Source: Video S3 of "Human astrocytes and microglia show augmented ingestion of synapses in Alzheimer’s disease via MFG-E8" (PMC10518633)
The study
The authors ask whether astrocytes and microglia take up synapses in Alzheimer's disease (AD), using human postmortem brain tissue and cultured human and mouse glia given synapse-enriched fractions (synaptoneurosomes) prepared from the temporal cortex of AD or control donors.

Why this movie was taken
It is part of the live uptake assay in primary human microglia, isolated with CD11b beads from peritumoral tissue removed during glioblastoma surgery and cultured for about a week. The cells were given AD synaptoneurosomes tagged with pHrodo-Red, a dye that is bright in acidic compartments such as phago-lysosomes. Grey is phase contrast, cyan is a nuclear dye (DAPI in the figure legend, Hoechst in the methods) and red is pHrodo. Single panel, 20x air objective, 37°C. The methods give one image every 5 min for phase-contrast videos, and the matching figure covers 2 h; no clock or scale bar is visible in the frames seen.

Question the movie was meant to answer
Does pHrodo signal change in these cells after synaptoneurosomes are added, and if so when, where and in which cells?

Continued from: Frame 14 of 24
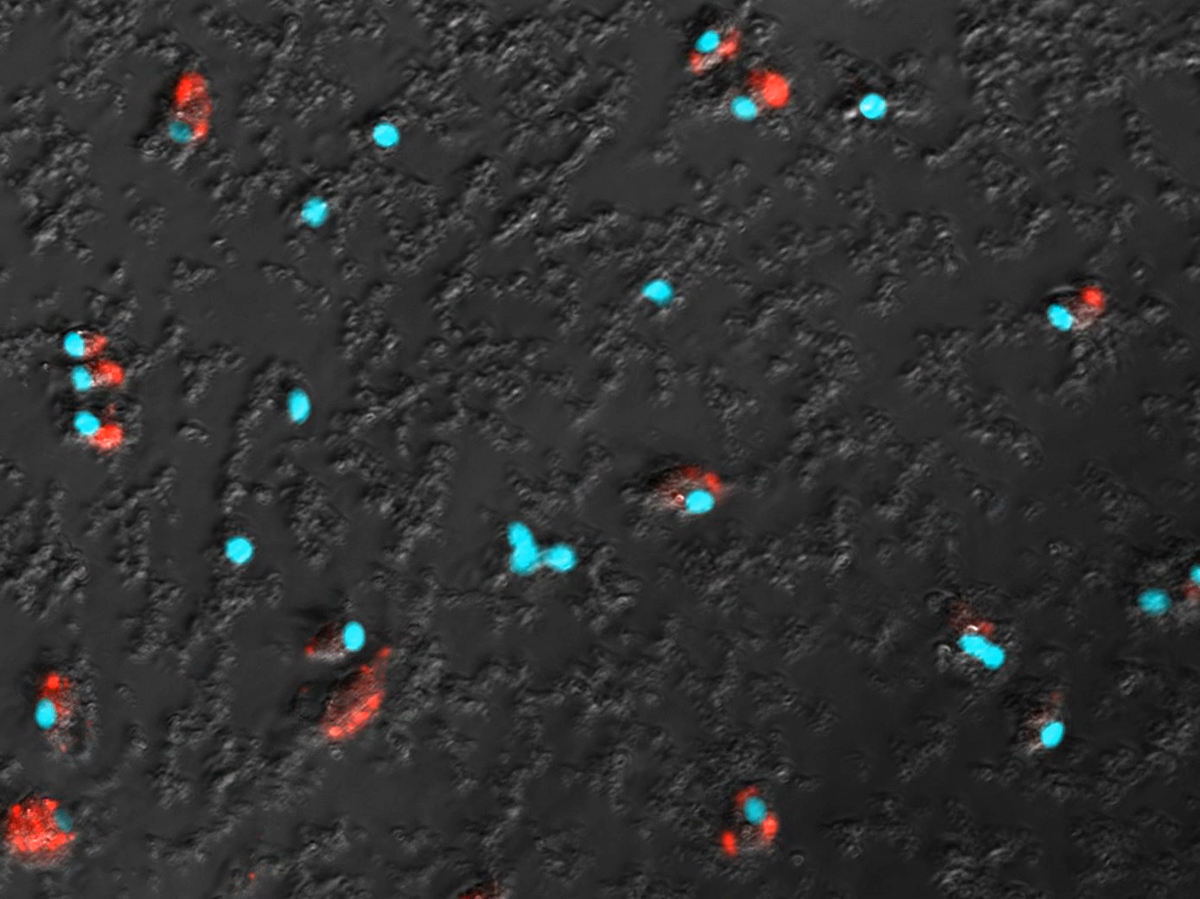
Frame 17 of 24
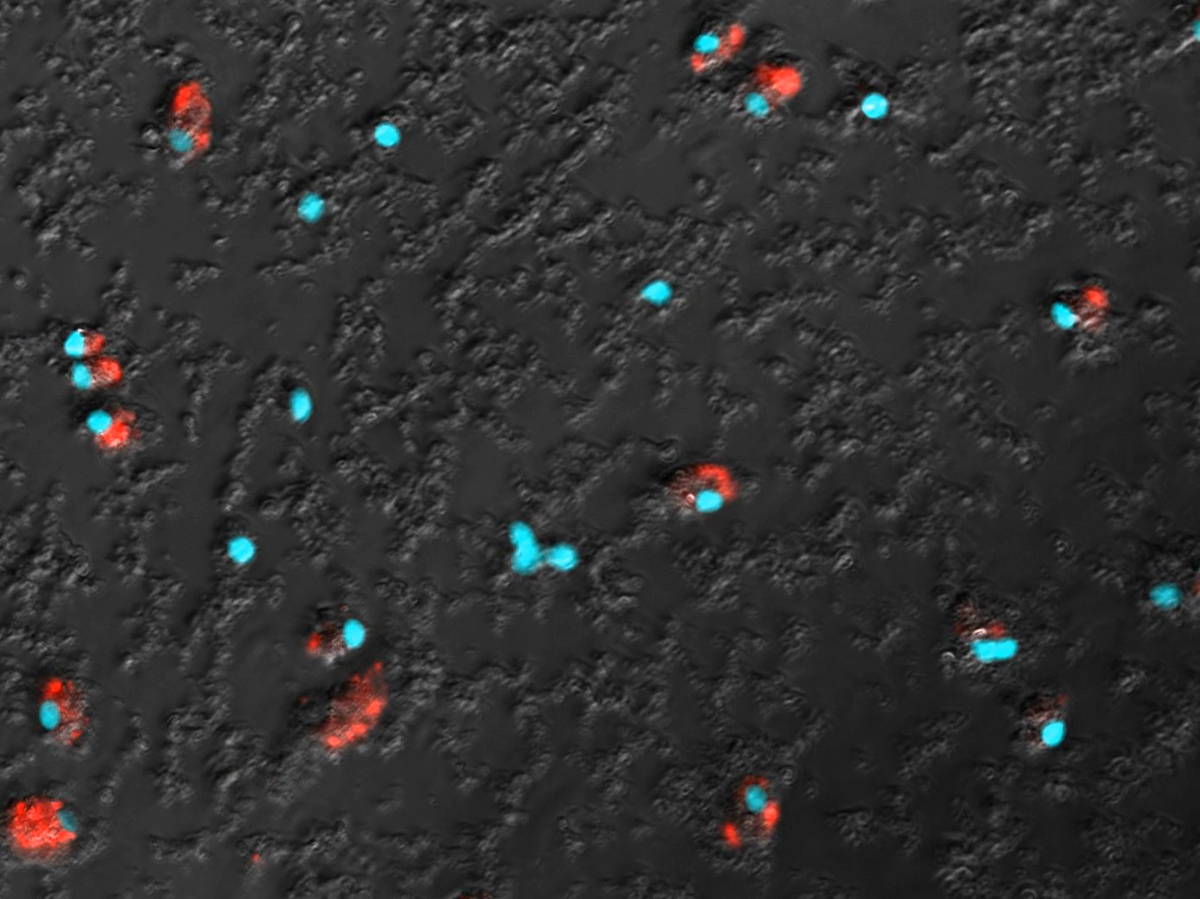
The microglia are still building up acidified cargo, now mainly within cells already loaded. In the central spindle cell, pHrodo intensifies over about 15 min from a patchy area into a bright arc capping the nucleus, as expected if maturing phagosomes collect among perinuclear lysosomes. The lower-left cell draws in its trailing cytoplasm while its few pHrodo spots become a broader granular patch, so more compartments have probably acidified, although compaction also concentrates signal. The lower-right cells gain little, and external clumps remain dim.

Loaded cells still move. In the lower cell of the left-hand group, nucleus and cargo advance together away from its steadier neighbours, and a thin veil then appears ahead, probably an actin-rich lamella. Its compact focus loosens into granules, favouring clustered vesicles. The lower-right paired nuclei rotate as a unit, implying close mechanical coupling. They began as two separate cells, so a single binucleate cell would require fusion, which nothing here reports.

The isolated nuclei remain pHrodo-dark, so exposure to clumps alone does not produce the signal.

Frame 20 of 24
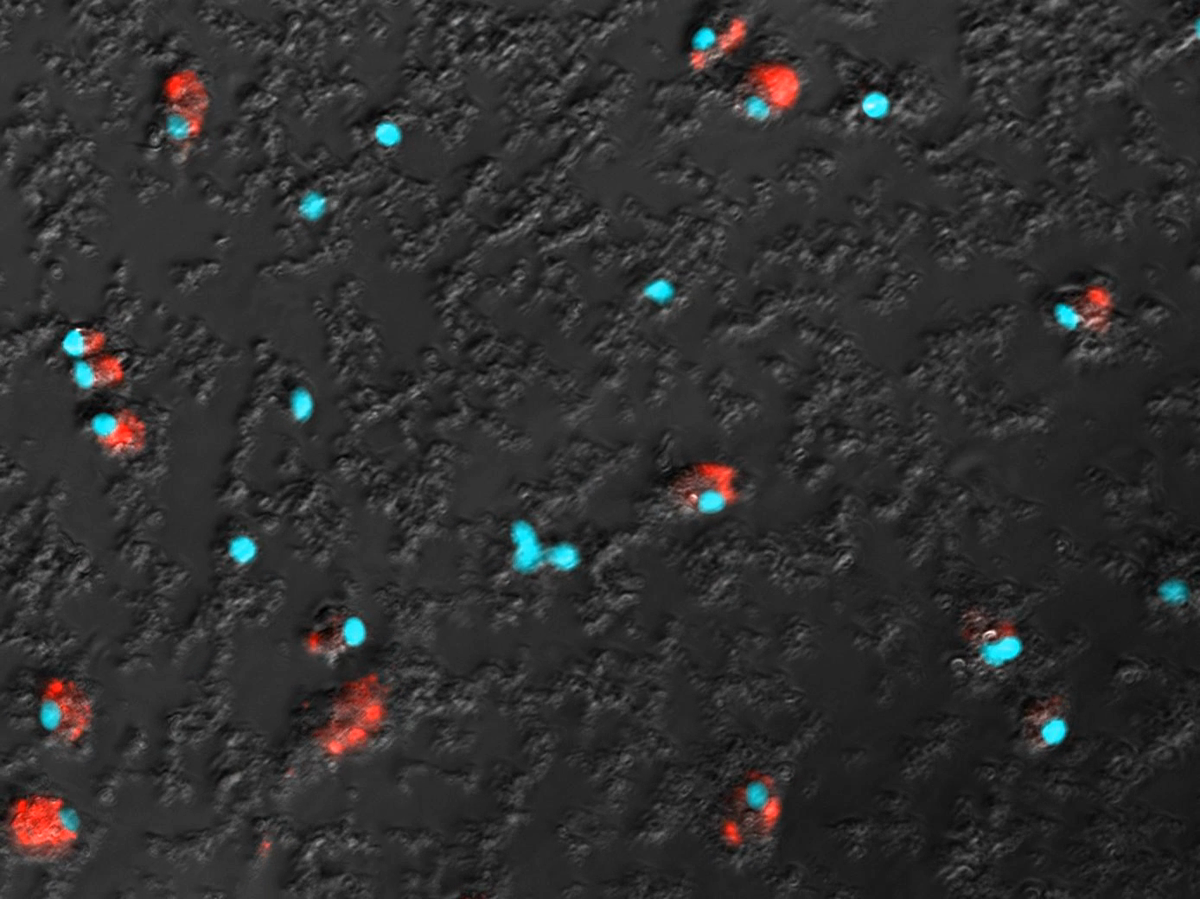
The microglia are still accumulating acidified cargo, but almost entirely in cells already loaded, with little sign of new cells joining in. In the upper spindle cell, the labelled body rounds up and grows by about 60% in area over about 15 min, with more total signal, so vesicles are being added or acidified as well as crowding together. In the central spindle cell, the pHrodo arc fills in to form a dense patch against one side of the nucleus, while the granules at its other end stay faintly labelled. The lower-right cells remain weakly loaded.

Carrying cargo does not stop movement: the upper-left cell, which had been backing away, reverses, and its nucleus and bright end advance together, probably by actomyosin-driven translocation. The lower cell of the left-hand group also creeps forward with its load.

A small pHrodo spot now lies among clumps just beyond the curved body. Another, nearer the field edge and visible since about 35 min, has crept roughly toward that body. Both may sit in a thin process, carried inward as vesicles or drawn in as the process shortens, although released acidic vesicles are possible. The clumps generally remain dim.

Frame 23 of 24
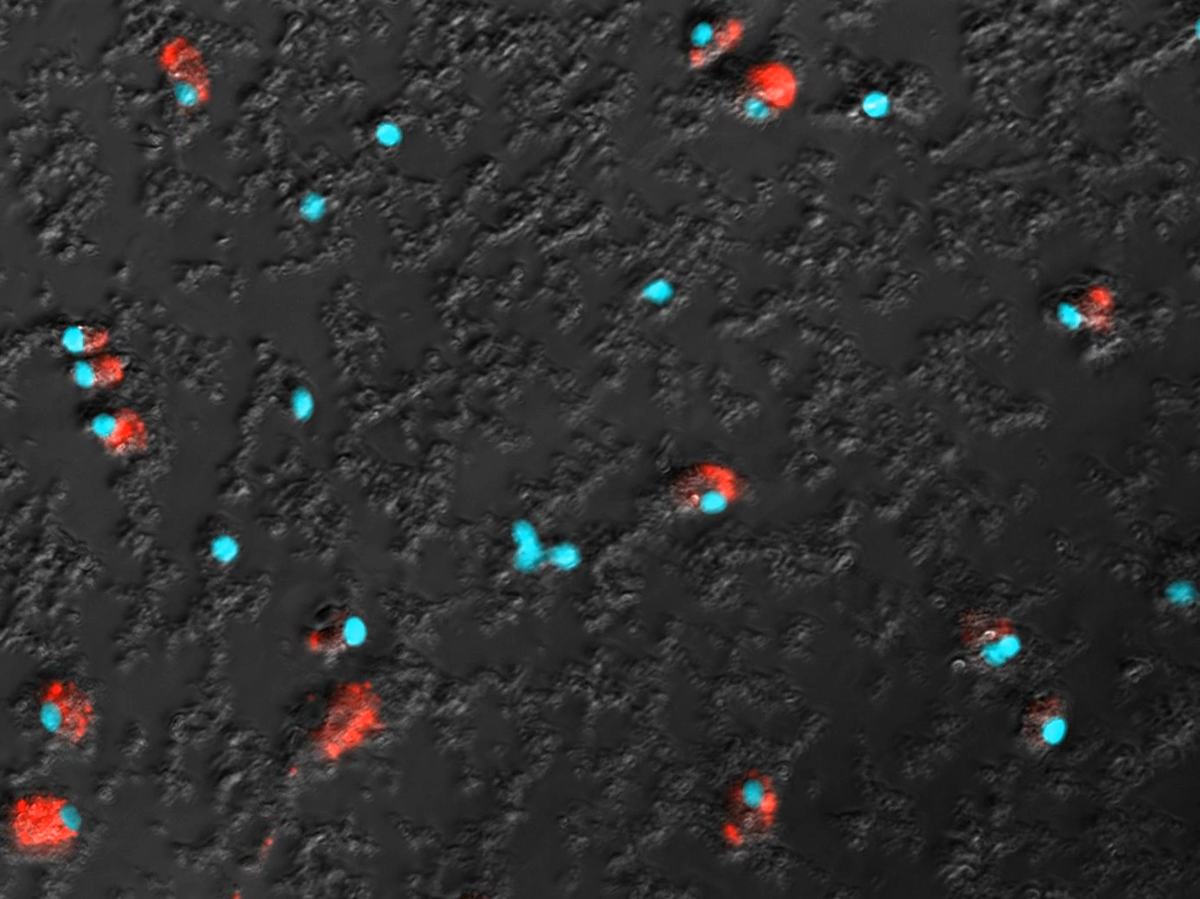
The microglia are approaching a plateau: over about 15 min total pHrodo rises only about 4%, after about 12% in the previous 15 min, no clear new responder joins, and the lower-right cells stay weakly labelled. Clumps are still plentiful in the dish. Each cell's capture or phagosome-maturation capacity or local contact may be limiting, or dye signal could level off as proteases break down the labelled proteins. The brightest bodies also sit at the display limit, which could hide further gain there.

The upper-left microglial cell instead speeds up, carrying its nucleus and acidified cargo more than one nuclear diameter past stationary neighbours. Its loaded end leads and the nucleus follows, so phagocytosis has not stopped it crawling.

The small spot beyond the curved body persists. It now lines up with the older spot nearer the field edge, which lies on a thin streak, and with a new one at the edge itself. This favours vesicles in a thin process, though a trail left by a cell is possible.

An isolated, pHrodo-dark nucleus slides steadily while nearby ones hold still, consistent with a motile cell that has not acidified detectable cargo.

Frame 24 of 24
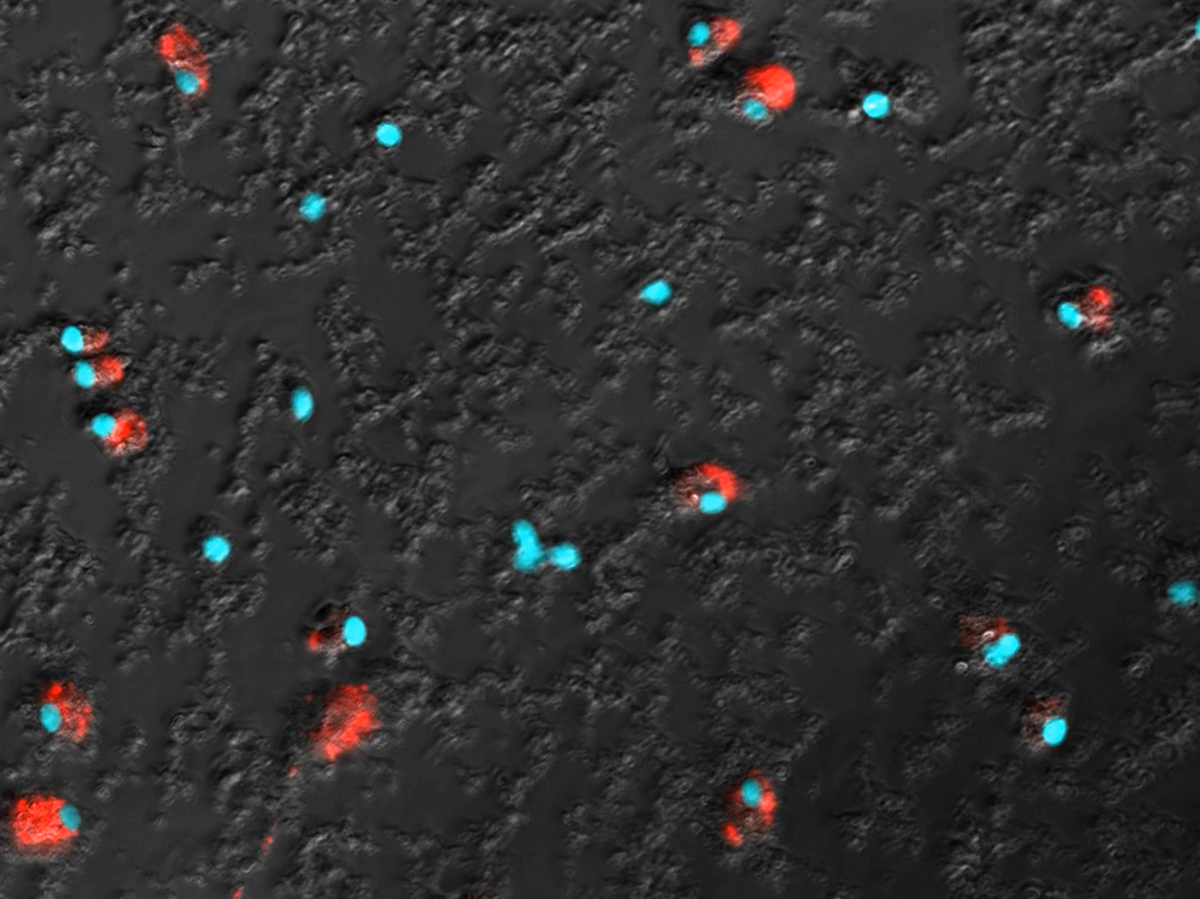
The microglia end the movie holding their acidified cargo near a steady level. Over this last 5 min step, pHrodo spreads to no new cell and most loaded cells change little, consistent with the plateau, though one step cannot prove it. The exception is the cell above the upper spindle cell, whose labelled patch broadens beside its nucleus, so some cells are still rearranging or adding cargo. Clumps are plentiful overall, but several cells border bare ground, so local contact could limit them.

The upper-left cell keeps crawling: its loaded end and nucleus move forward by nearly the same distance, about half a nuclear diameter, so the cell moves as a unit. The isolated pHrodo-dark nucleus also slides on while its neighbours hold still. The line of spots beyond the curved body persists, still compatible with a thin process or a trail.

Overall, the signal appeared after bulk delivery, inside granular microglia, early in some and late in others, while clumps stayed mostly dim. That supports uptake into acidic compartments; complete degradation remains untested.

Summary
Microglia capture synaptic material, enclose it in phagosomes and acidify these as they fuse with lysosomes; pHrodo reports the acidification step. Times assume 5 min per frame, with frame 1 as zero. At the start, granular, vesicle-rich microglia showed only faint baseline signal, possibly lipofuscin, which is known to sit in microglial lysosomes (PMC10624656). Synaptoneurosome clumps settled in bulk from about 10 min, with dark nuclei joining them at about 15 min. pHrodo rose first in several microglia at 20-25 min and in most by 35 min, while external clumps stayed dim. From 50 to 95 min, scattered patches became denser, often beside the nucleus, and late cells joined. This probably combines further uptake and acidification with transport and clustering of vesicles; the upper spindle cell's bright body kept growing, most sharply at 80-95 min. From about 95 to 115 min, signal neared a plateau, though some loaded cells kept crawling. Saturation of uptake, limited local contact and loss of dye signal could each explain that, and the display limit in the brightest cells may hide some further gain.

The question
Yes: pHrodo rises after the synaptoneurosomes arrive. Frames 1-4 (0-15 min) show near-baseline cells despite growing clumps; frames 5-8 (20-35 min) show onset, and frames 11-24 the build-up. The signal lies in granular cytoplasm beside nuclei and sometimes at cell ends. Most attached microglia respond, but unequally; the lower-right cells remain weak, one attached cell near the top with a short process stays dark throughout, and late-arriving nuclei without visible granular cytoplasm remain dark. The movie answers when, where and in which cells clearly at the level of single cells. It only partly establishes the mechanism: without an uptake or acidification blocker, phagocytosis is inferred. Nor does it test an AD-control difference or complete digestion.

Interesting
1. Microglia load very unequally: by frame 24 the cell at the lower-left corner is packed, with about twenty times the displayed signal of the lowermost lower-right cell. Their size, activation state, receptors or local supply may differ. The difference is clear, its cause unknown. Tracking clump contact per cell, then staining the same cells for TREM2, CD68 and complement receptors, would help.

2. A strongly labelled body near the central-left spindle cell has no visible labelled nucleus. In the first frames a spindle-shaped body with a long process already lies under the nucleated cell, and the two separate by about 30 min, so the labelled body is probably that spindle. pHrodo spots later line up beyond it, on a similar course to the process; one, visible from 35 min, creeps toward the body, which suits vesicles in a process better than a trail. It could be a detached cytoplasmic fragment, an unlabelled cell or part of its neighbour. I am fairly sure it is separate. A membrane dye and z-stacks would test this.

3. Nuclear dye dims in some loaded microglia (upper-left, lower-left corner, upper spindle and lowest cells), while nuclei without cargo stay bright. Other loaded cells, such as the central one, do not dim clearly, and the upper-left nucleus partly rebrightens late while its cargo stays. That favours changes in cell shape or focus; dye efflux or chromatin change is possible. My confidence is low. Z-stacks with a histone-tagged reporter and an ABCG2 inhibitor would separate these.

